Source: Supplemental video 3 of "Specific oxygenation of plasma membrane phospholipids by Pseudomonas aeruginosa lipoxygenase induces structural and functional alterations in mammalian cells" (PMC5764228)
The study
The authors add a purified recombinant lipoxygenase, an enzyme secreted by the bacterium Pseudomonas aeruginosa (PA-LOX), to human red blood cells and to cultured human lung epithelial cells (A549), and test what it does to membrane lipids and to the cells.

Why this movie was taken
It is one of eight films of living A549 cells, four without enzyme (videos 1–4) and four with 250 µg/ml PA-LOX (videos 5–8). This one is most likely a no-enzyme control that received an equal volume of PBS. Pre-confluent cells in one well of an 8-well glass-bottom slide, one randomly chosen spot, single panel. Transmitted-light DIC, 20× objective, 488 nm laser; no fluorescent marker. Images every 5 min for the first hour, then every 15 min, about 16 h in total, so movie speed is not constant. No clock or scale bar is visible.

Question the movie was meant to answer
How do the shape, integrity and division of A549 cells behave over these hours without the enzyme, as a baseline for comparison with treated wells?

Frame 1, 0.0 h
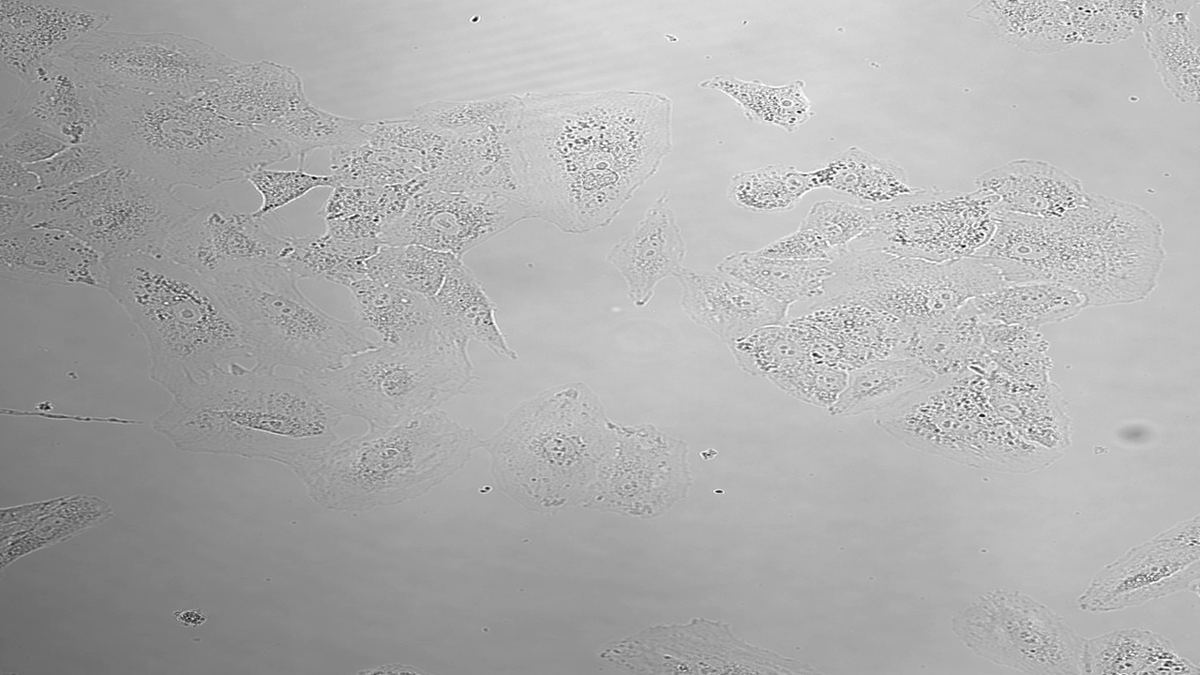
These are A549 cells, a human lung adenocarcinoma line with features of alveolar type II epithelium. Each cell adheres to the glass, pushes out actin-driven lamellae where it has free space, and holds on to neighbours through cell-cell contacts; growing cells also round up to divide, typically about once a day in culture. The plasma membrane underlies all of this as the barrier that keeps cell volume and ion balance. It is also the substrate in question: PA-LOX can oxygenate polyunsaturated fatty acids in membrane phospholipids, and the study asks whether that harms cells. This well probably received only PBS, so it should show how untreated cells behave under the same imaging.

At the start the cells look intact and well attached. Most are flat and gathered in loose islands, with a few single cells and open glass between them, so there is room to migrate and divide. Thin, broad lamellae fan out at island edges, while some cells taper into narrow tails, which suggests motility that one frame cannot prove. Without a label, refractive differences reveal nuclei, some with clear nucleoli, surrounded by granules that are probably lysosomes, lipid droplets or lamellar bodies. I see no clearly rounded mitotic cell and no obvious blebbing or swelling.

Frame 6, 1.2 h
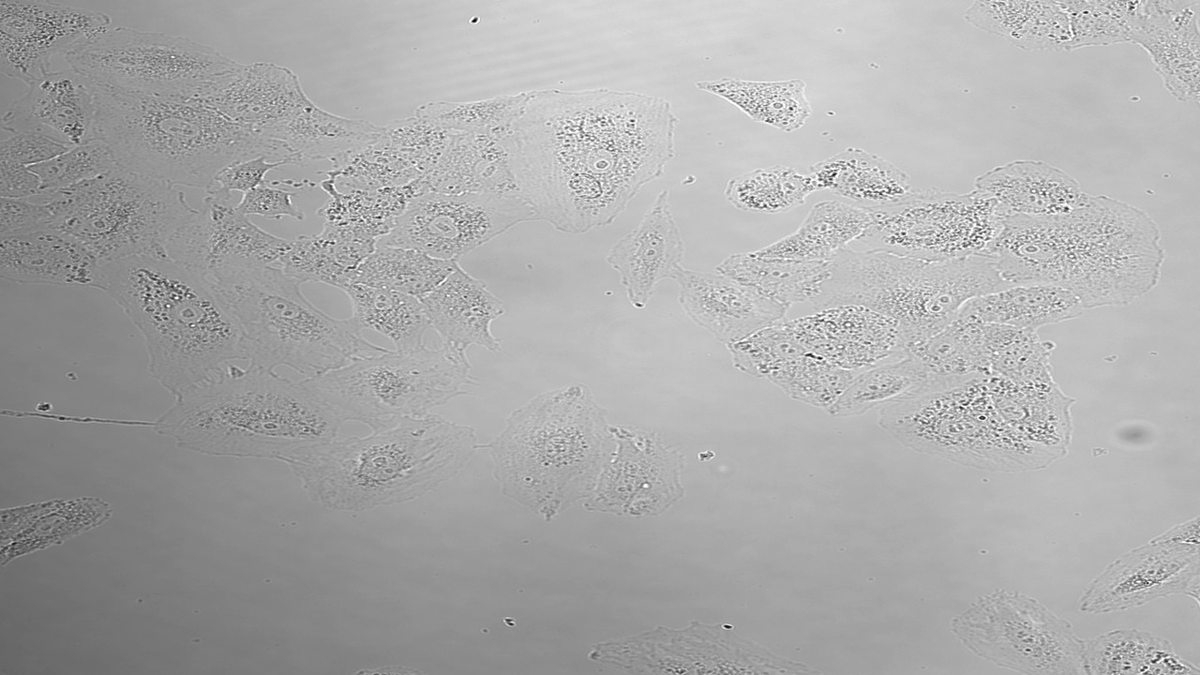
An A549 cell appears to complete division within this interval, so the cycle is running in this well. The thick, angular cell beside the gap in the left island was probably already entering mitosis at the start. It first draws in its margins, staying tied to its neighbour by a thinning strand. By 0.5 h it is compact, and by 0.7 h two similar-sized bodies lie side by side, so cytokinesis probably fell in that window, when an actomyosin ring would pinch the cell in two. The labels overstate time here, because the first images are about 5 min apart: the split took roughly 5 min and the whole interval about 25 min, a fast but normal pace for cytokinesis. Chromosomes are not resolved, but one compact body becoming two makes division the best reading.

The thin, beaded strands left across the gap look like retraction fibres, which in other adherent cells keep a rounding cell anchored and guide re-spreading. By 1.2 h, about 10 min after the split, both daughters are flattening and extending new protrusions. Nearby, an island-edge cell has withdrawn most of its tapered tail, supporting active motility. The other cells largely hold their places, without obvious blebbing or swelling.

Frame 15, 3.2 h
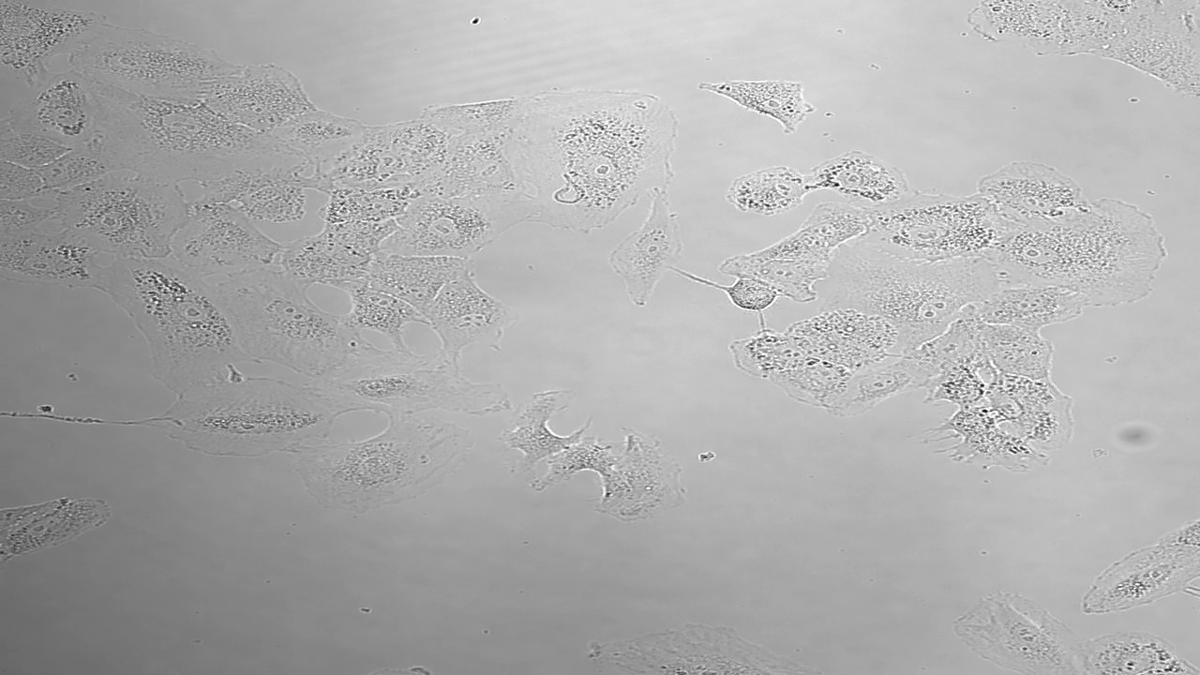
Division continues in this well: two more A549 cells round up and split, and a third may be starting. In the pair below the left island, one cell pulls in by 1.9 h, is compact at 2.3–2.6 h and is two bodies at 2.8 h; by 3.2 h both are flattening. The granular cell at the lower edge of the right island rounds over a similar period, stays compact until 2.8 h and is two rounded bodies at 3.0 h, which by 3.2 h have become spiky and spreading. Images are still about 5 min apart until 3.0 h, then about 15 min, so drawing in to splitting took only some 20–30 min of real time.

In dividing cells generally, focal adhesions disassemble at mitotic entry, which rounding and retraction-fibre formation require [PMC9106588], while cortical actomyosin tension and internal pressure round the cell; after cytokinesis, adhesions and protrusions return. The quick re-spreading fits that and argues against dying cells.

At the right island's inner edge, a flat cell has become a smooth ball between 2.8 and 3.2 h, tethered by thin strands. Mitotic entry is likely, though detachment or early death remains possible. The first daughters have flattened back into their island.

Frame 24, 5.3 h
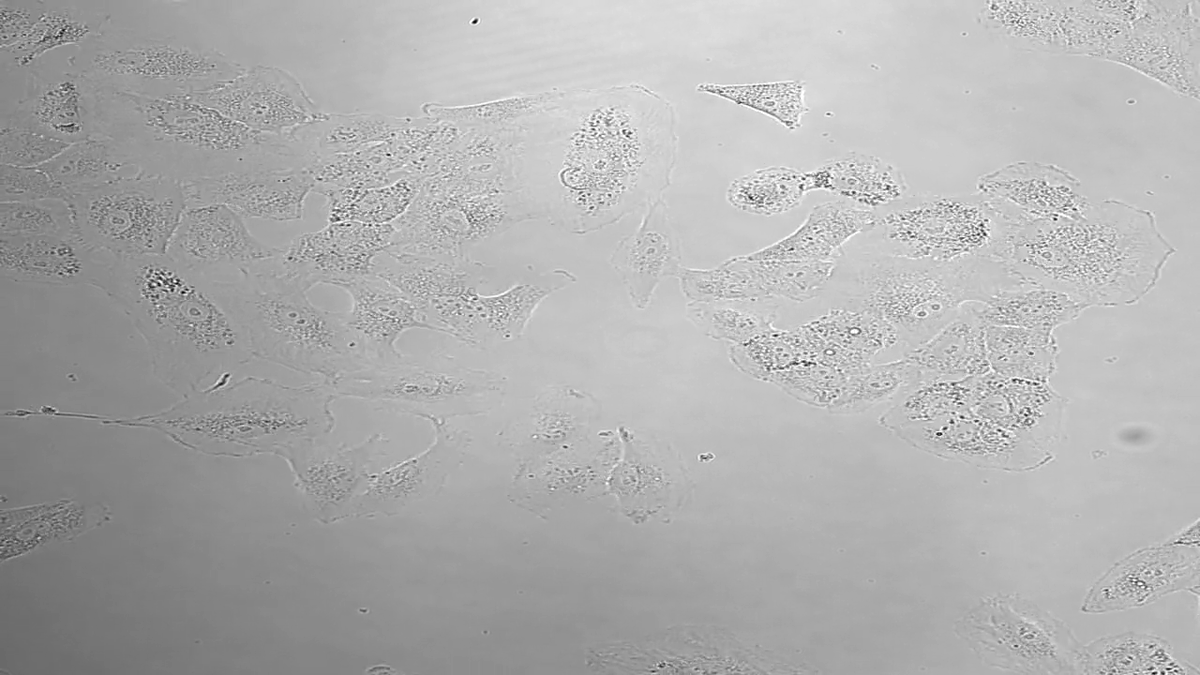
The tethered ball at the right island's inner edge was most likely a mitotic cell: by 3.7 h it has given way to spreading cytoplasm, and by 5.3 h two flat cells occupy its place, one touching the neighbouring spindle-shaped cell. That makes death or detachment unlikely.

Another A549 cell divides at the bottom of the left island. Flat at 3.2 h, it is rounded by 3.7 h with long strands still attached to its former margins, and two bodies by 3.9 h. The daughters then spread more slowly, flattening by about 5.1 h. Their spread partly refills the mother's footprint, probably using adhesions left along the beaded retraction fibres. A granular cell in the upper left corner compacts by 3.9 h and appears as two separate granular bodies by 4.2 h, so it probably divides too, although the field edge cuts one body off.

Earlier daughters have flattened, and those in the right island have replaced spikes with a smooth lamellar margin. A left-island cell extends into open space, probably by actin-driven protrusion. I see no clear lysis.

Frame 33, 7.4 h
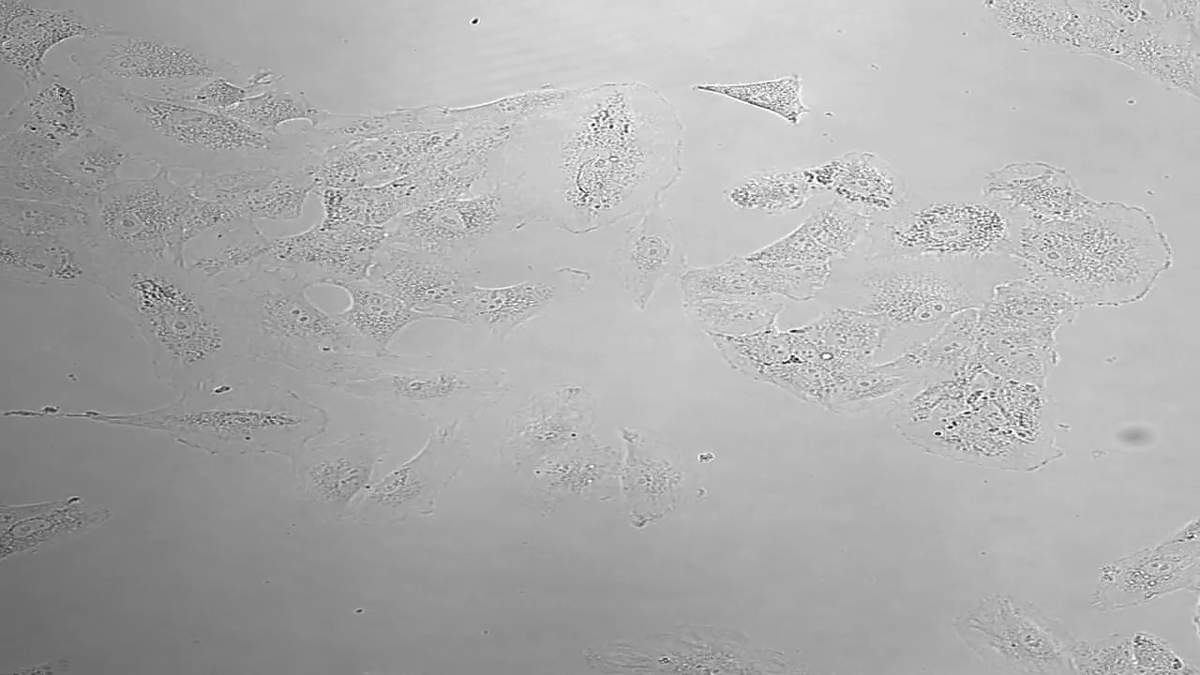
Division continues, so these A549 cells are still cycling well into the film. In the middle of the left island, a flat cell contracts into an angular body by 5.6 h, appears as two spiky bodies at 6.0 h, and has largely flattened back among its neighbours by 6.5 h. A second cell at that island's upper edge draws in by 7.0 h and looks like two bodies at 7.4 h, probably just after cytokinesis. A granular cell in the lower right corner compacts at 6.0–6.3 h and is two bodies at 6.5 h, both spreading again by 6.7 h; granules are visible in both, so the mother's organelles were probably shared out.

The granular bodies in the upper left corner have spread again, which argues against death there and fits daughters re-attaching. Below the left island, a curved tether between neighbouring cells is lost, probably through adhesion release and retraction. Most right-island cells change only at their margins, keeping their granules and contacts. I see no lysis or sustained blebbing.

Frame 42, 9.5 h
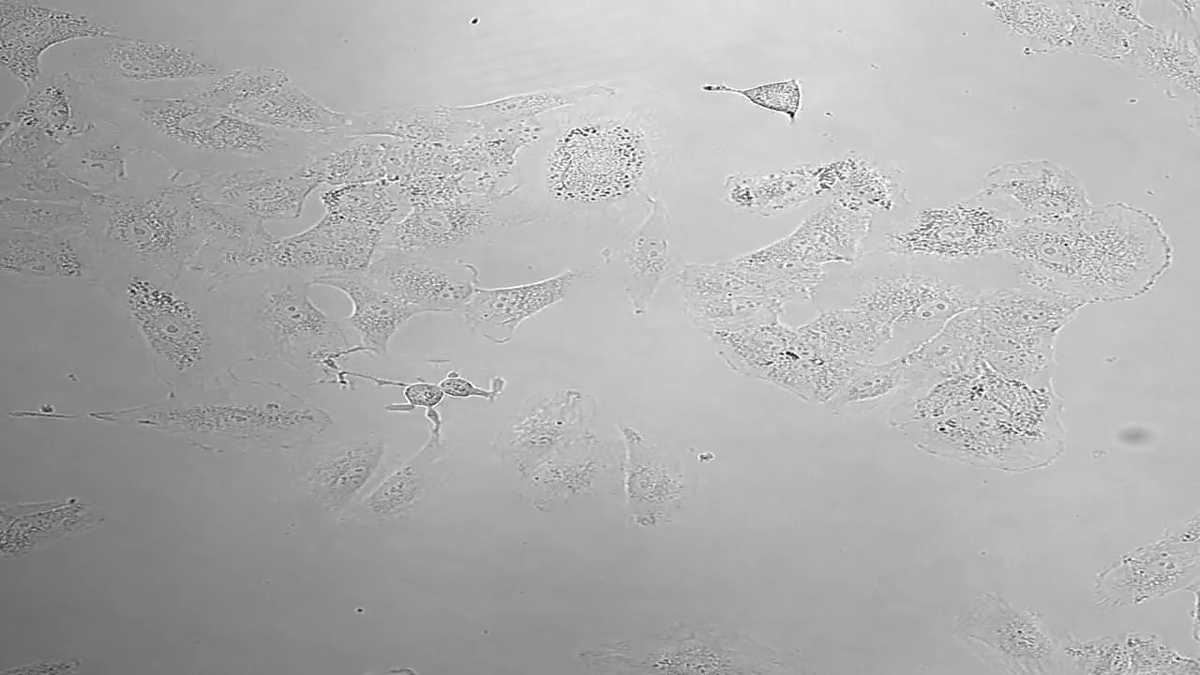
Division remains the main activity, and two more A549 cells complete it. In the left island's upper middle, a granular cell draws in by 8.3 h, is compact at 8.8 h, is two small round bodies at 9.0 h and has given way to spreading cytoplasm by 9.3 h. Below that island, a spindle-shaped cell is still flat at 8.8 h, compact at 9.3 h and two bodies at 9.5 h. Branched strands to its old attachment sites are probably retraction fibres along which the daughters can re-spread.

The large, granule-rich cell at the island's outer edge holds its broad lamella until 9.3 h, then contracts into a disc. Its granules now ring a clearer centre, which suggests mitotic entry, with a spindle excluding organelles, though chromosomes are unresolved and early injury is not excluded. The isolated triangular cell also narrows, leaving a thin tail, through either tail retraction or early rounding.

The pair formed at the island's upper edge near 7.4 h has flattened, supporting division there. I see no lysis.

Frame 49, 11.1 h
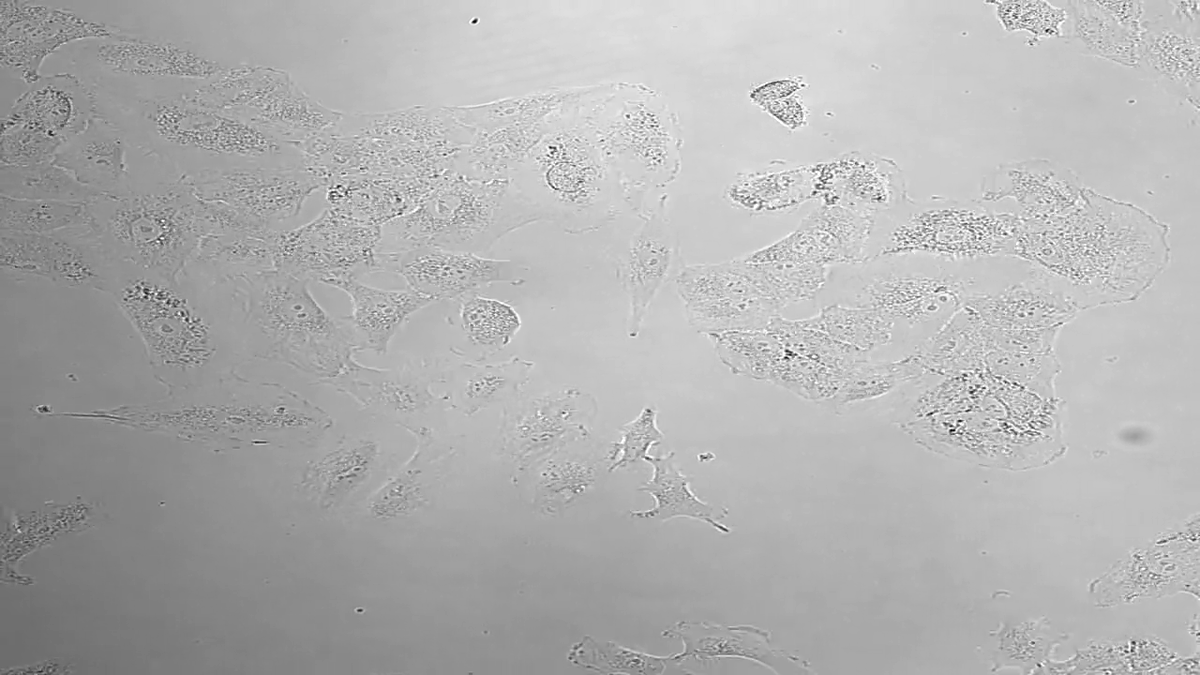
At least five more A549 cells divide in quick succession, which settles two open questions. The granule-rich cell at the left island's edge stays a disc until 9.7 h, turns angular by 10.0 h and is two bodies by 10.2 h, so its contraction was mitotic rather than injury. Both daughters carry granules, suggesting the organelles were shared out, and have spread broad lamellae by 10.7 h. The isolated triangular cell pulls in its tail, is oval by 10.0 h and is two bodies by 10.2 h, so that narrowing was early rounding. Its daughters remain compact at 11.1 h, perhaps because spreading is slower there.

Beside the earlier lower pair, a flat cell rounds by 10.0 h, splits by 10.2 h and forms two spiky, spreading cells by 10.7 h. A cell at the bottom edge becomes two joined bodies at 10.4 h, and one near the lower right corner is pinched into two at 10.7 h. In the upper right corner, a granular cell has drawn in its margins by 10.9 h, perhaps entering mitosis.

The pair from 9.5 h has flattened. The tapered cell at the left island's lower margin is now compact, but nucleoli are still visible in it, which argues against mitosis. I see no lysis.

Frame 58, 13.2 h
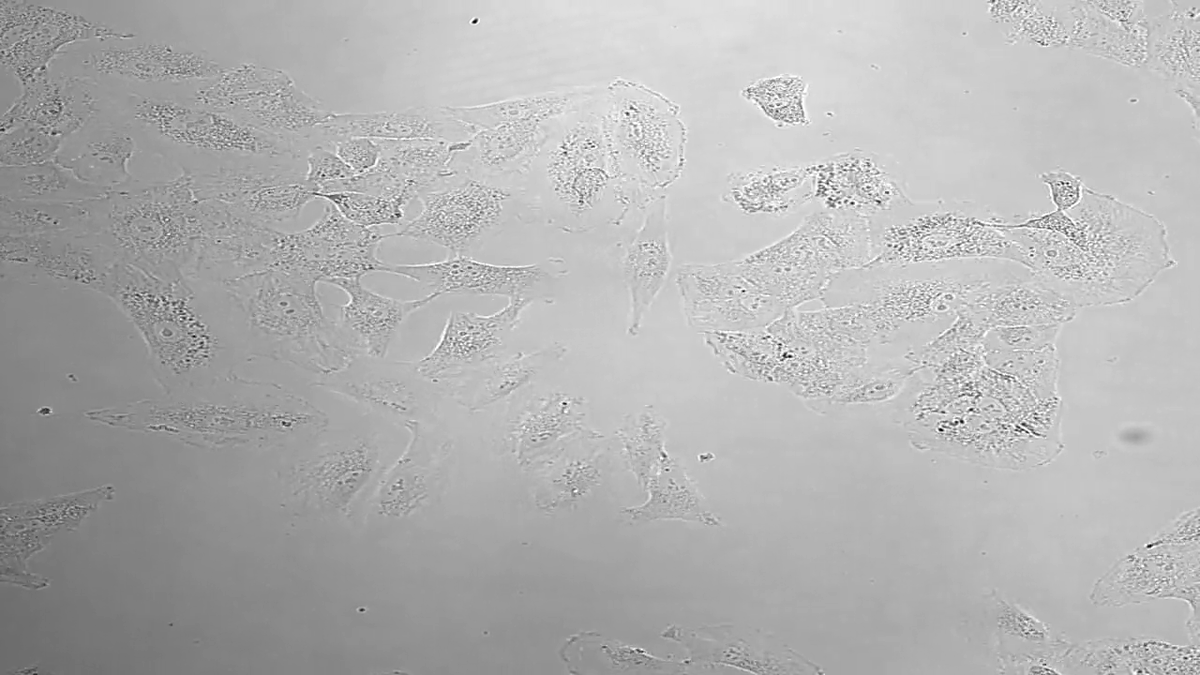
At least four more A549 cells divide, so proliferation has not visibly slowed. In the upper right corner, the granular cell that had drawn in is two round bodies at 11.6 h, and both spread again over the next hour. Beside the granule-rich cell in the right island, a flat cell draws in by 12.1 h, is a tethered ball at 12.5 h, and is two spreading bodies by 12.8–13.0 h. At that island's upper edge, a cell contracts by 12.5 h and is two compact bodies by 13.0 h. Strands still join them to each other and to a neighbour, one perhaps an intercellular bridge. In the left island, a cell draws in from about 12.3 h, is notched at 13.0 h and looks divided at 13.2 h; an angular cell just below may follow.

The compact cell at the left island's lower margin re-spread as one body with its nucleoli still visible, so it was remodelling its adhesions rather than dividing. The isolated daughters now sit flush, with a faint boundary between them in some frames, which favours close adhesion over fusion. The long spindle-shaped cell at the left island's lower edge has withdrawn its tail, probably by rear de-adhesion and actomyosin contraction. I see no lysis.

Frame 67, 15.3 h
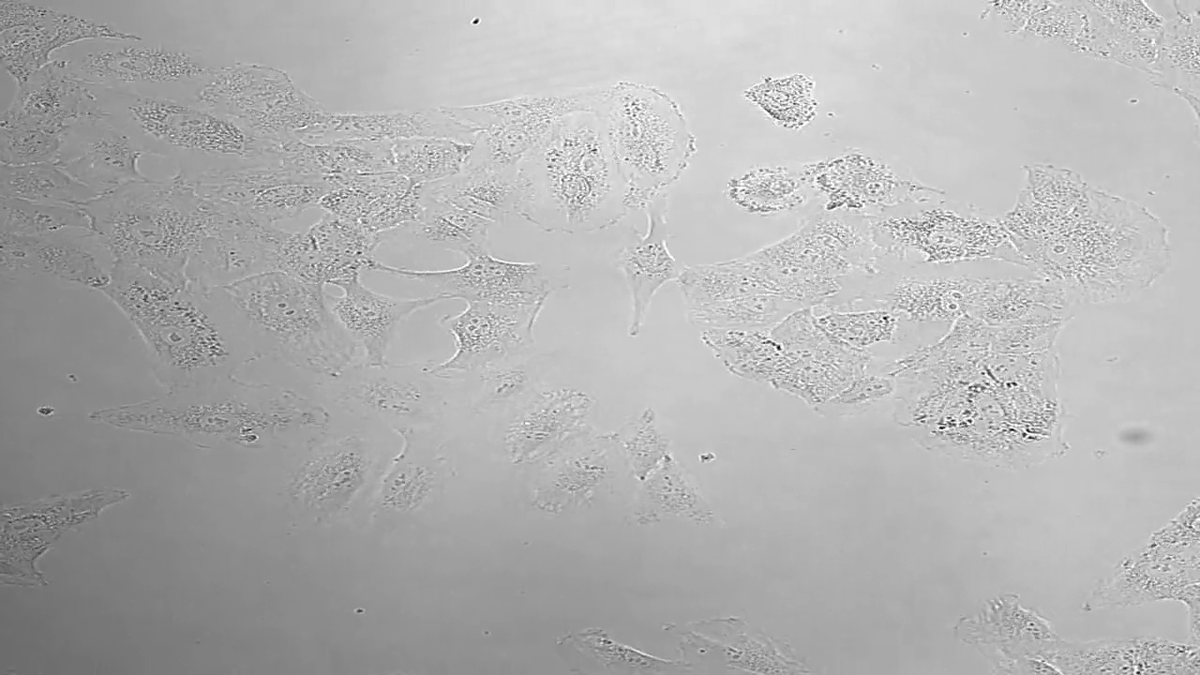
Division continues, with earlier candidates resolving and at least one new pair forming. In the left island, the angular cell pending at 13.2 h compacts by 13.4 h, is a smooth oval with dark granules at its rim at 13.7 h and appears as two bodies by 13.9 h. Its flat neighbour follows almost the same course without becoming as round. Both pairs have largely flattened by 14.4 h, consistent with daughters rebuilding adhesions after cytokinesis.

At the right island's upper edge, the two compact bodies lose their strand to the neighbouring cell by about 14.1 h. The outer one broadens into a lamella by 14.4 h, supporting the earlier division reading. A granular cell at that island's lower left contracts by 13.7 h, is two granular lobes by 14.1 h with a cleft between them at 14.4 h, and has re-spread by 14.6 h, so it most likely divided. A central cell has drawn in its margins by 15.3 h, perhaps entering mitosis.

The spindle-shaped cell in the gap is joined to the right island by a short process from 14.6 h, apparently bridging the two groups, and by 15.3 h its upper margin is drawing in. I see no lysis, so this probable control still offers a baseline of intact, motile, dividing cells.

